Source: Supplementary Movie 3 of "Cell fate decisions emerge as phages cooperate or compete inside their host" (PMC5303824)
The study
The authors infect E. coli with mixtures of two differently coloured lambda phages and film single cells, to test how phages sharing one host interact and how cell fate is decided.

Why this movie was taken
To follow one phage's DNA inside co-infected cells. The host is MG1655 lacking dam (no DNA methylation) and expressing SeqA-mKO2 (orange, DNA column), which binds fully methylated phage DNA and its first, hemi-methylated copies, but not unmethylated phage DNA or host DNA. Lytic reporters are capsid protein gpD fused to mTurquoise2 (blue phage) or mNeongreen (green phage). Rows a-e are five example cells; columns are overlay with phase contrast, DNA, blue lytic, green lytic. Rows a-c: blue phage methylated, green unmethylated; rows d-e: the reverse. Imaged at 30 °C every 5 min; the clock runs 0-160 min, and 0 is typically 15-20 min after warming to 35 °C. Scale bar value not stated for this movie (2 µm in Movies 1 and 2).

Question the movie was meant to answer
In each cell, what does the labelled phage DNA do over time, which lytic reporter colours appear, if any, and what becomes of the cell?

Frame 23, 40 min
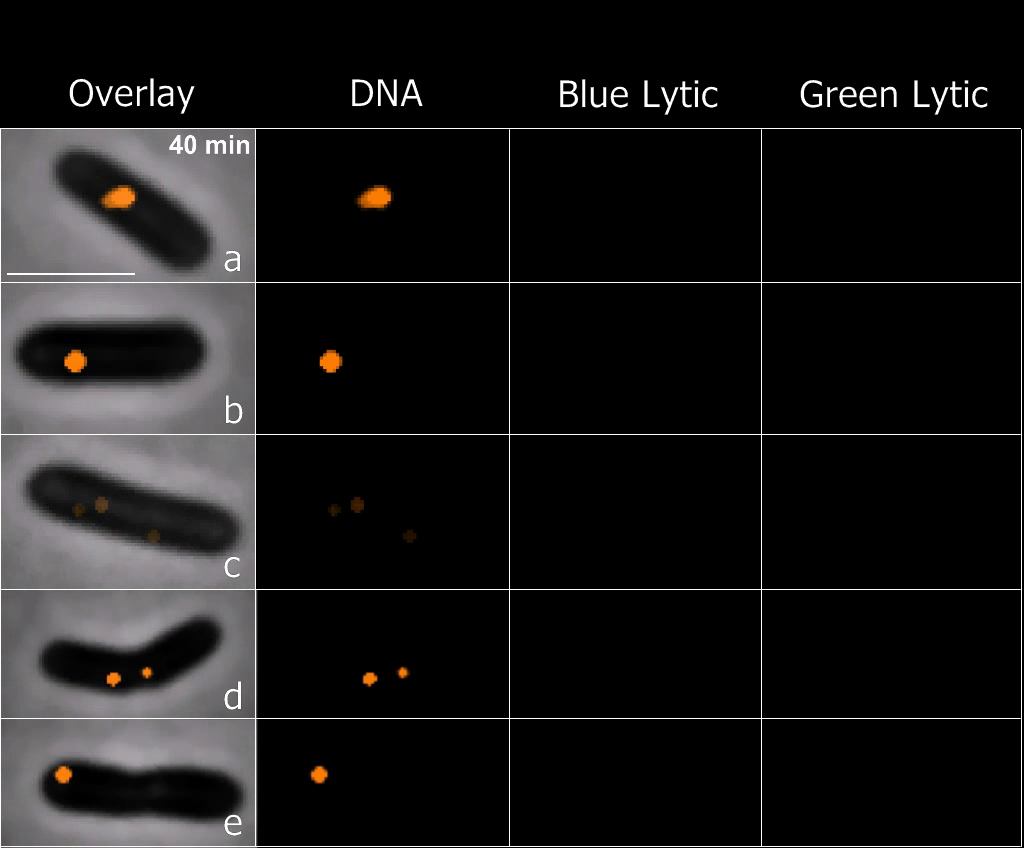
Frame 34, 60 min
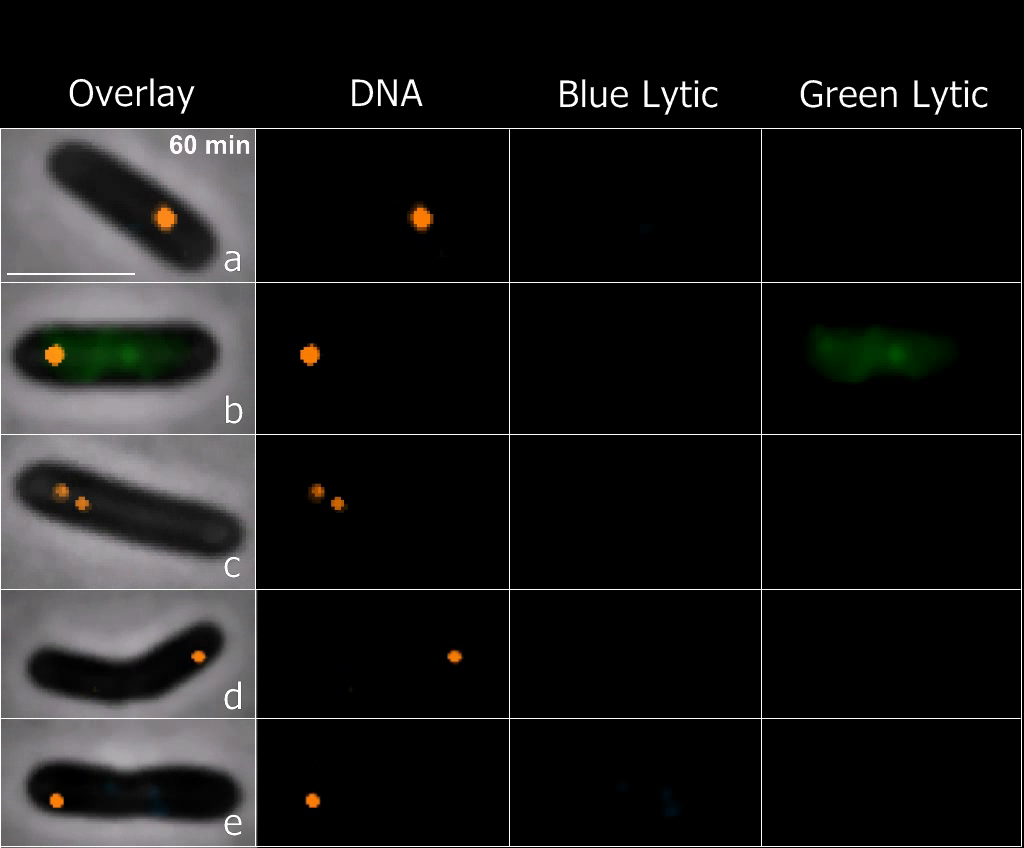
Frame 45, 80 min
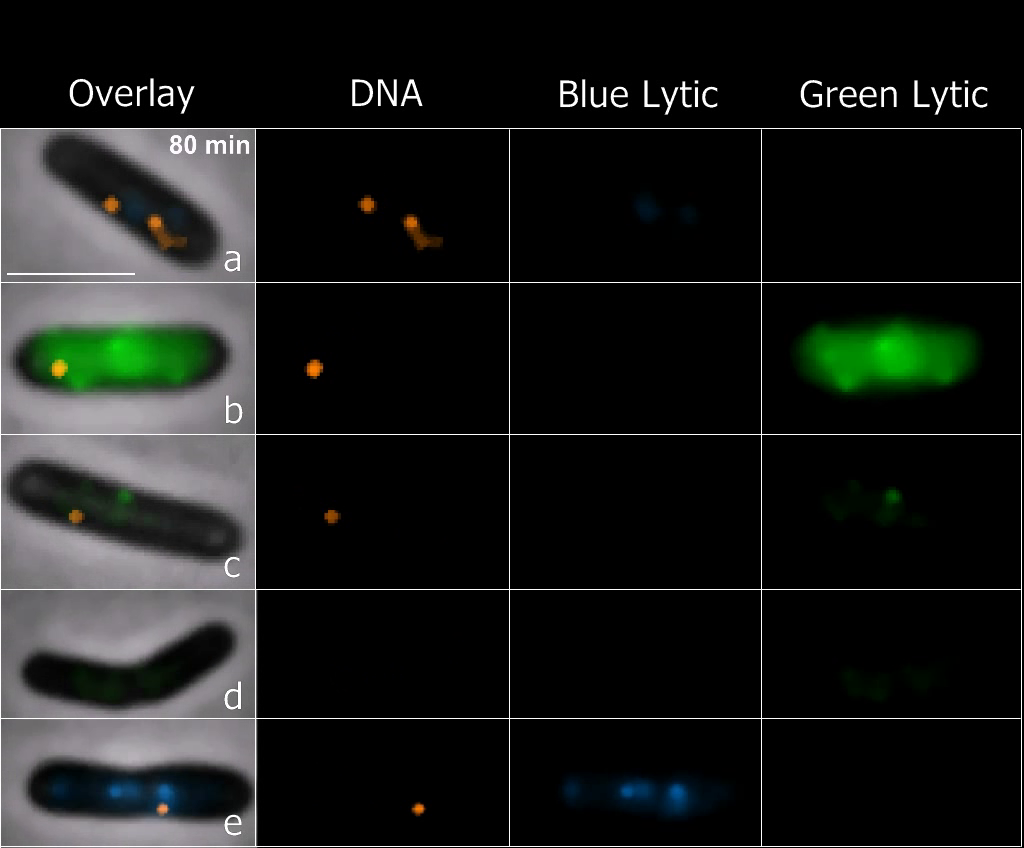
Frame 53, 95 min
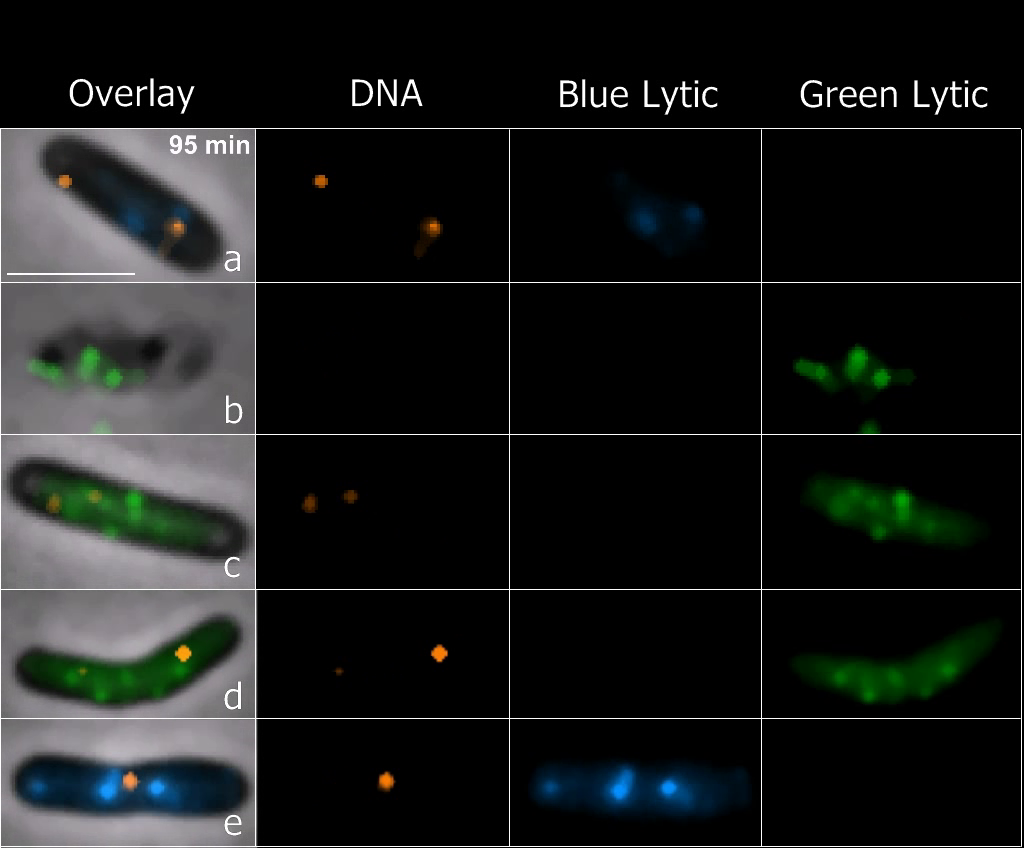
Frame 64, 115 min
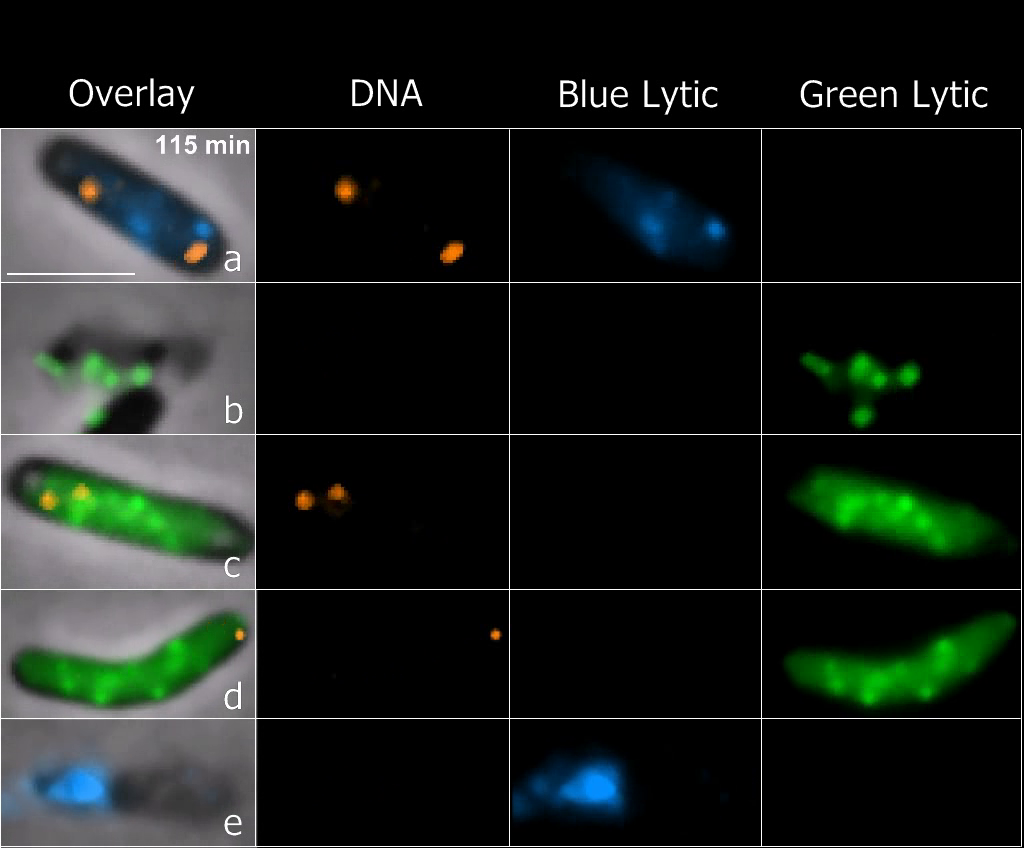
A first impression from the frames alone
A genome that appears to replicate never makes visible capsid protein, while its partner takes over the host. Seen: labelled blue-phage DNA goes from one focus at 10-20 min to three weak foci from 30 min and stays multiple for long periods. Only gpD-mNeongreen ever appears (from about 75 min), and no gpD-mTurquoise2 appears up to lysis. Known: labelled strands can separate only by replication, and one methylated genome can give at most two foci. Inference: at least two blue genomes probably entered and at least one replicated, so a block may act after first replication and before late expression. In b and e the silent genome never visibly separated, so c may be a second kind of silencing. Alternatives: three blue genomes entered without replicating, blue phage turned toward lysogeny, a defective blue phage, or gpD-mTurquoise2 below the display threshold.

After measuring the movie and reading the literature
Late-arriving virus DNA separates but stays silent
In one of five filmed bacteria infected by two colours of the same virus, the labelled virus's DNA appears late and separates into up to three spots but never makes visible coat protein while the other virus kills the cell, which the authors already show and count as domination with late entry.

What cannot be tested comes first. The movie cannot show that the green phage arrived earlier, because its DNA is unlabelled; that the blue DNA replicated, because orange brightness is clipped and swings five-fold; or that blue capsid protein was truly absent, because the display floor reads exactly zero.

What is seen is real, in one of five cells. In cell c no labelled DNA is visible at 0 min. A faint spot appears at 5 min near the right end, and a bright one sits near the left end at 10-20 min. Three foci are present at 30-45 min, then one to three. Peak counting finds two or more foci at 13-16 of 24 time points and three at 3-5. The same counting never finds more than one in cells b and e, so noise does not split spots. Green capsid protein appears from 75 min and fills the cell before lysis at 160 min. Blue like that in a or e is excluded.

The reader's counting rule holds: one methylated genome gives at most two labelled copies, and the legend says three or more foci means more than one phage. That at least one genome replicated does not follow, since three unreplicated genomes would look alike.

The source paper already has all of this. Figure 5d is this cell, rotated, titled "Dominating lysis, Late ejection". It counts separating foci in 9 of 24 dominated cells, 6 of those 9 late; with methylation swapped, 3 of 17, 2 of 3 late. Together, 12 of 41 separate and 8 of 12 are late. Four of 12 are not late, so lateness cannot be the whole account, and I found no matching rate for winning phages. The authors do not claim the link is proved, and they discuss resource depletion, dormancy and cis-acting Q.

I favour their reading, about 60%. A block after replication remains possible but is not required.

One loose end: the blue phage's lysogenic reporter is the same protein as the DNA label. Late diffuse orange in c exceeds that in b and d at matched displayed green. Against a hidden lysogenic vote stand measured green-to-yellow crosstalk, clipped green, orange tracking green in c, free SeqA label, and diffuse orange in cell a without green. I give it 15%. The finding is confirmed, already published and of low interest as new.

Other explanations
1. Three or more blue genomes entered and un-clustered without replicating, about 15%. For: foci merge and re-separate. Against: needs at least three entries. Test (intensity per focus): cannot be run.

2. Blue genome turned lysogenic (cI-mKO2 shares the DNA channel), about 15%. For: outside compact foci, at displayed green 240-255, 79-91% of c pixels exceed orange 20 at 140-155 min, against 13-39% in d (135-145 min) and 0% in b; c lyses at 160 min and mixed-vote cells lyse later (147-151 against 114 min). Against: green-to-yellow crosstalk is measured at up to about 6% of green (Supplementary Fig. 2d); orange-green pixel correlation in c rises to 0.63; green is clipped, so matching is imperfect; SeqA-mKO2 itself gives diffuse orange; a shows diffuse orange with no green; a and d also lyse at about 150 min, so late lysis is not specific. Movie 4c, green-lytic with no visible yellow, shows crosstalk can be invisible but in another host and at another contrast. Not run: raw crosstalk correction.

3. Late block after replication (cis-acting Q or replisome starvation), about 7%. Both are discussed by the authors. No Q or late-promoter reporter.

4. Defective blue phage, about 3%. Untestable.

Display clipping is a limit on all readings: weak blue is possible, a- or e-like blue is excluded.

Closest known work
Nearest: PMC5303824 (source, opened). Same cell, observation, counts and main explanation. Left as new: nothing in the observation; only the untested idea of a distinct post-replication block.

PMC5300877 (opened, keyword passages): same SeqA/dam- approach with YFP; more than two foci read as more than one phage; first two copies separate in 235/330 single infections; cis-acting Q proposed to keep genomes individual. No two-colour domination in the passages read.

PMC7393140 (opened, keyword passages): late pR' transcripts in only a subset of pR clusters in one cell (75/2035 cells) and conflicting decisions at different locations (48/2035). A precedent for uneven late expression, without two marked phages in the passages read.

PMC4126663 and PMC8546580: search openings only; different measurements.

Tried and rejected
Genome counting by summed mKO2: about 5-fold swings and clipping. Low-level blue in c: pixel maximum 0 throughout, clipped. Noise splitting a single focus: rejected, b and e give 0 of 24 points with more than one peak at three thresholds. Duplicate frames: 33 true time points. Fig. 5d against the movie at 5 min: resolved by rotation. Diffuse orange in c as crosstalk: b and d show less at matched displayed green, but crosstalk is documented and green is clipped, so unresolved. Movies 4 and 5 as repeats: not the same case. Six literature searches gave only the same group's papers as close hits.

